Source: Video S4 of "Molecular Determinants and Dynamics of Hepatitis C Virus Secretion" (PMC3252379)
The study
The authors combine RNA interference against host membrane-trafficking genes with live imaging of the hepatitis C virus (HCV) core protein in cultured human hepatoma cells (Huh-7.5), to study how the virus leaves the cell.

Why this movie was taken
It is one of three matched movies comparing core puncta made by different viral RNAs: the tagged virus, a bicistronic version of it, and (here) a bicistronic version lacking NS2 (ΔNS2). NS2 is a viral protein that earlier work reported to be needed for virion assembly. Core carries a small tetracysteine tag (TC-core) that binds the dye ReAsH, so bright spots report tagged core. Cells were electroporated with viral RNA, stained and imaged live 72 hours later by spinning disk confocal microscopy at 37 °C. Single greyscale panel; one 200 ms exposure every 2 s, with a printed clock running from 0 to 132 s; playback is 10x real speed. No scale bar. The paper notes that this type of dye photobleaches quickly. The paper's text does not name the cell structures seen in this field.

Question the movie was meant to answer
How do core puncta behave over about two minutes in a cell carrying the virus without NS2?

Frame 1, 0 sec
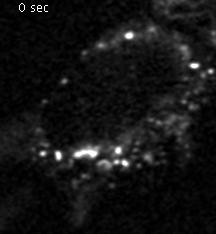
This hepatoma cell has been making hepatitis C proteins for three days, and the signal comes from ReAsH bound to tagged core, the protein that builds the viral capsid. From other work, core is made at the ER and moves onto lipid droplets, where it forms caps that often face the ER. NS2 links the envelope proteins with the viral enzyme NS3-4A, and this link helps take core off droplets into small puncta that travel along microtubules (PMC3197604). Large core-coated droplets hardly move even in virus-producing cells (PMC3197604), so the small puncta are the informative ones here. NS2 mutants that lose contact with NS3 still load droplets with core but make fewer motile puncta (PMC3197604), so the movie tests whether small puncta can travel with no NS2 at all.

At the start, core is concentrated around a large, dark, rounded region that is probably the nucleus. Most of it lies on one side, in a thick bent band and a dimmer crescent arched over a dark interior, shapes that would fit core capping part of a lipid droplet, though no droplet marker confirms this. Compact bright puncta sit nearby and others are spaced around the rim, while a weaker, mottled signal on another flank may be ER-associated core or dye background. A single frame cannot show which of these pools move.

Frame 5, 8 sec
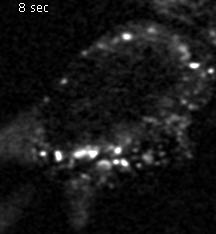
Over these eight seconds the brightest core accumulations stay put, as expected if this core sits on large or anchored structures. The puncta beside the band and the elongated one on the opposite flank keep their places and spacing. One bright punctum on the nuclear rim creeps sideways by about half its own width, and a faint one farther along shifts even less. Such small steps fit jostling in crowded cytoplasm. In other work, microtubule motors move cargo at around a micrometre per second, so a fast run of a bright punctum should have shown up here. Slower transport is not yet excluded: droplets coated with core's lipid-binding domain average only about 40 nm per second (PMC3815211), too little to notice in eight seconds.

The thick band now looks like two abutting bodies, so it may be clustered core deposits rather than one continuous coat. The weaker mottled signal keeps changing its fine pattern, which would fit a shifting ER network, though noise contributes. Haze in the flanking regions brightens without new puncta, probably from a slight focus change or dye background rather than new core.

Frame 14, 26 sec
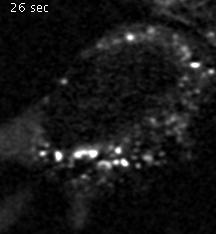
Core remains essentially parked: over these 18 seconds the large deposits beside the nucleus and the compact puncta next to them keep their arrangement, which strengthens the case that they are held on big or anchored structures. The bright punctum on the nuclear rim is the exception. After about 16 seconds it moves back along the rim, toward its dimmer, stationary neighbour, by less than its own width. This retraces the step it made in the first eight seconds and leaves it close to where it started. A there-and-back step of this size, made independently of its neighbours, fits a carrier that is tethered or caged in the crowded cytoplasm better than one being hauled along a microtubule.

A faint rim punctum farther along fades by 24 seconds without a visible track, so it may have left focus or bleached. The weak signal on the opposite flank rearranges, briefly forming a thin strand at 20 seconds, which would fit moving ER but is close to noise. The thick band's two bodies again appear joined by a curved bridge, leaving a continuous droplet coat possible.

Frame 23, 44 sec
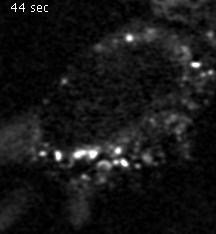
Most core stays parked for another 18 seconds: the large deposits, the compact puncta beside them and the elongated punctum on the opposite flank all hold their positions. The bright rim punctum also stops and, if anything, slips back slightly, which again points to confined jostling.

The dimmer crescent keeps the arc over a dark interior that it has had from the start. At about 40 seconds weak signal below it hints at the rest of a ring, as would happen if core caps one side of a droplet heavily and the other side thinly, though noise or a small focus change could give the same impression. The thick band's bridge thins again, so its switching between one body and two is probably not real fusion or separation.

Beyond the elongated punctum, a faint spot beside a stationary one stays distinct after a brief dip at 26 seconds. It was already there in the first seconds, so it has not travelled in. The weak signal nearby reshuffles and partly fades, as moving ER, focus change or bleaching could produce.

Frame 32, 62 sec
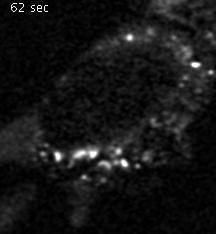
Core remains parked through another 18 seconds. The band, the crescent, the compact puncta beside them and the elongated punctum all keep their places, and the bright rim punctum now shows no net movement, which supports confined jostling over transport.

The clearest change is a partial loss: an isolated punctum on the nuclear rim holds steady until about 52 seconds, then falls to roughly half its peak brightness by 60 and spreads into a smear stretched along the rim, its brightest point shifted by about half the punctum's own width. It does not run away, because the smear stays at the same site. In the same few seconds a faint spot near the elongated punctum disappears and a dim punctum next to the bright rim one also weakens, while the large deposits stay bright. Losses this sudden, shared by separate sites, fit a small axial shift of cell or focus better than bleaching, which should be gradual.

Another rim punctum blends into a diffuse band, perhaps ER or nuclear envelope, which also fits a slight focus change. The crescent keeps its arc around a dark interior, so a partial droplet coat remains plausible but unproven.

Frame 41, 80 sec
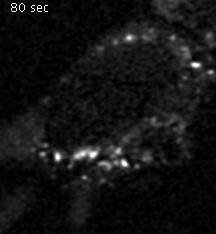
Core stays parked for another 18 seconds: the deposits, the compact puncta beside them, the elongated punctum and the bright rim punctum all hold position. At a typical motor speed, 18 seconds would carry cargo many micrometres, so whatever holds these pools is not being hauled along microtubules during this interval.

Beside the elongated punctum, a small hook is clear at 64 seconds and again around 72 to 76, then softens. The same curved outline has appeared on and off since the first seconds, so it is probably a lasting structure: core may be lining a curved membrane or part of a small droplet there, with focus changing how clearly it shows.

Two faint puncta nearby dim in place, the lower one almost vanishing by 80 seconds. Bleaching would hit such weak spots first, although small carriers could also drift out of the section. A faint spot next to the bright rim punctum becomes distinct again at 78 to 80 seconds, at the site where a dim punctum had faded about 20 seconds earlier. A return to the same place points to a carrier moving in and out of focus rather than a new arrival. The weak, ER-like signal keeps reshuffling between frames without carrying any punctum along.

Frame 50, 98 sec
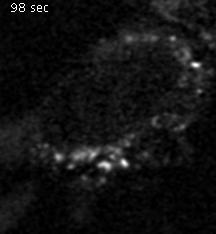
Core still shows no directed transport, but a different level of the cell probably comes into view. The deposits change little until about 92 seconds; by 98 the thick band dims and loses its crisp edges, while the neighbouring crescent brightens into a solid cap. Both keep their places, so this is better explained by a slight axial shift of cell or focus than by core passing from one to the other. Bleaching alone could not brighten the crescent.

The same shift probably explains why the bright rim punctum fades in place, its dim neighbours disappear, and a spot beyond the elongated punctum sharpens without a track. The elongated punctum stays bright, so it may extend through more depth.

Near it, the earlier hook now looks almost like a closed ring, and the weak signal on that flank outlines a larger oval loop, recognisable since about 84 seconds. Core may line small droplets or curved ER there, though dye background on membranes could look similar.

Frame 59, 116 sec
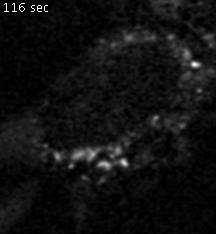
Core remains held in place for another 18 seconds, but the cell appears to stay at the new level that came into view near 98 seconds. The deepest blur, at 100 seconds, passes within a few seconds. After it the thick band again shows two adjoining bodies, yet it stays softer and dimmer than before the change, while the neighbouring cap stays brighter than it was and thins toward an arch over a darker underside. The bright rim punctum comes back only as a dim, diffuse spot at its old place. A lasting axial shift of cell or focus explains all of this, and bleaching alone could not have brightened the cap. Nothing bridges the band and the cap to suggest that core passed between them. The elongated punctum and the small spot beyond it keep their positions.

On the rim, a small sharp punctum between the bright rim punctum and the elongated one begins to edge slowly toward the former after about 110 seconds, by well under its own width, so it looks more like jostling or drift than a motor run.

The weaker structures are less stable. The oval loop breaks up by 108 seconds, partly returns at 110 and ends as a bright hook plus separate patches, while the near-ring beside the elongated punctum becomes a compact patch. These may be pieces of shifting ER or clustered small droplets moving through the section, so one larger loop now looks less secure. A faint strand between the deposits and the hook also comes and goes, but no punctum travels along it.

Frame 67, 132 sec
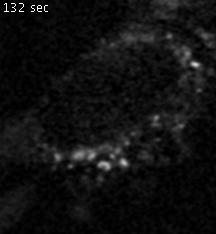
Core ends the movie as it began, held in place: over these last 16 seconds the large deposits, the brightest compact punctum beside them, the elongated punctum and the small spot beyond it all keep their positions, though dimmer. The arch among the deposits curls more clearly around a dark interior, which fits core capping a lipid droplet, though a droplet dye would be needed to show it. On the rim, the small sharp punctum creeps slightly farther toward the remnant of the bright one. Since about 104 seconds it has covered only about half its own width, the slow pace of drifting membrane or cytoplasm rather than of a motor. The faint spots below the deposits dim in place, through focus change or bleaching.

Across 132 seconds, this cell shows only small jostling and slow creep, with no sustained run of core. The still deposits say little about NS2, because large core-coated droplets barely move in virus-producing cells too (PMC3197604). The lack of moving small puncta is the more telling part: the matched movies with NS2 each contain puncta that travel more than their own width. This fits the expectation that, without NS2, core still accumulates but rarely enters motile carriers. It does not prove it, because dim, fast or out-of-section puncta could be missed and this is one cell.

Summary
Core is made at the ER and, from other work, moves onto lipid droplets. NS2, by linking the envelope proteins with NS3-4A, helps take it off again into small puncta that travel along microtubules (PMC3197604). In this ΔNS2 cell, tagged core gathers mainly along one side of a dark region that is probably the nucleus, with smaller puncta around its rim.

From 0 to about 92 seconds, the large deposits and most bright puncta keep their places, while some puncta fade gradually, as bleaching would cause. The bright rim punctum steps about half its own width along the rim by 8 seconds, steps back between 16 and 26, then stays. An isolated rim punctum falls to about half its peak brightness between 52 and 60 seconds and leaves a smear at the same site. Between about 94 and 98 seconds the band blurs and dims, the neighbouring crescent brightens and the bright rim punctum fades, probably an axial shift. The worst blur, at 100 seconds, passes, but the shift lasts: the band stays soft, the crescent stays brighter than before, and the rim punctum returns only as a dim, diffuse spot. From about 104 seconds a small rim punctum creeps by about half its own width. At 132 seconds the crescent curls around a dark interior, as a partial droplet coat might.

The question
The movie answers this partly. In this cell, visible core puncta stay confined for about two minutes: they jostle, creep, dim or reappear in place, and none makes a sustained run. The frames at 0, 26 and 62 seconds show this best, because the same deposits and puncta can be matched; the elongated punctum can be followed to 132 seconds. From about 94 seconds, focus change and dimming weaken the evidence.

The comparison supports a difference in the small puncta. In the matched movie of the tagged virus, one bright punctum leaves its cluster and travels several times its own width, and the bicistronic movie with NS2 contains shorter runs of a few widths. The still deposits are not informative by themselves, since large core-coated droplets barely move in virus-producing cells either, and NS2 mutants that lose contact with NS3 keep core on droplets and have fewer motile puncta (PMC3197604). One cell per movie, imaged at different frame intervals, cannot show that NS2 loss causes the difference. Dim, fast carriers crossing the thin section between exposures could be missed, so counts from many cells are needed.

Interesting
1. The crescent brightens by 98 seconds and curls further by 132 while the band dims. Core may cap a droplet unevenly, with the cap facing the ER, as core caps often do in other work (PMC3197604). I am fairly confident of the arc, which is present from the first frame and resembles those caps, but less sure of the droplet. Droplet and ER dyes with rapid z-stacks would test it.

2. The largest deposits cluster on one side of the probable nucleus. In other work, core gathers droplets near the nucleus, where their movement ceases (PMC3815211), so ΔNS2 core may still do this. The clustering is clear, the cause a guess. Labelling centrosome, nucleus and droplets, with and without dynein inhibition, would test it.

3. Beside the elongated punctum, weak signal has formed a hook on and off since the first seconds and a near-ring at 98 seconds, while that punctum stays put. Core may line small droplets or curved ER beside an anchored site. My confidence is low, since dye background could look similar. Mock-transfected cells stained with ReAsH, and correlative electron microscopy, would help.

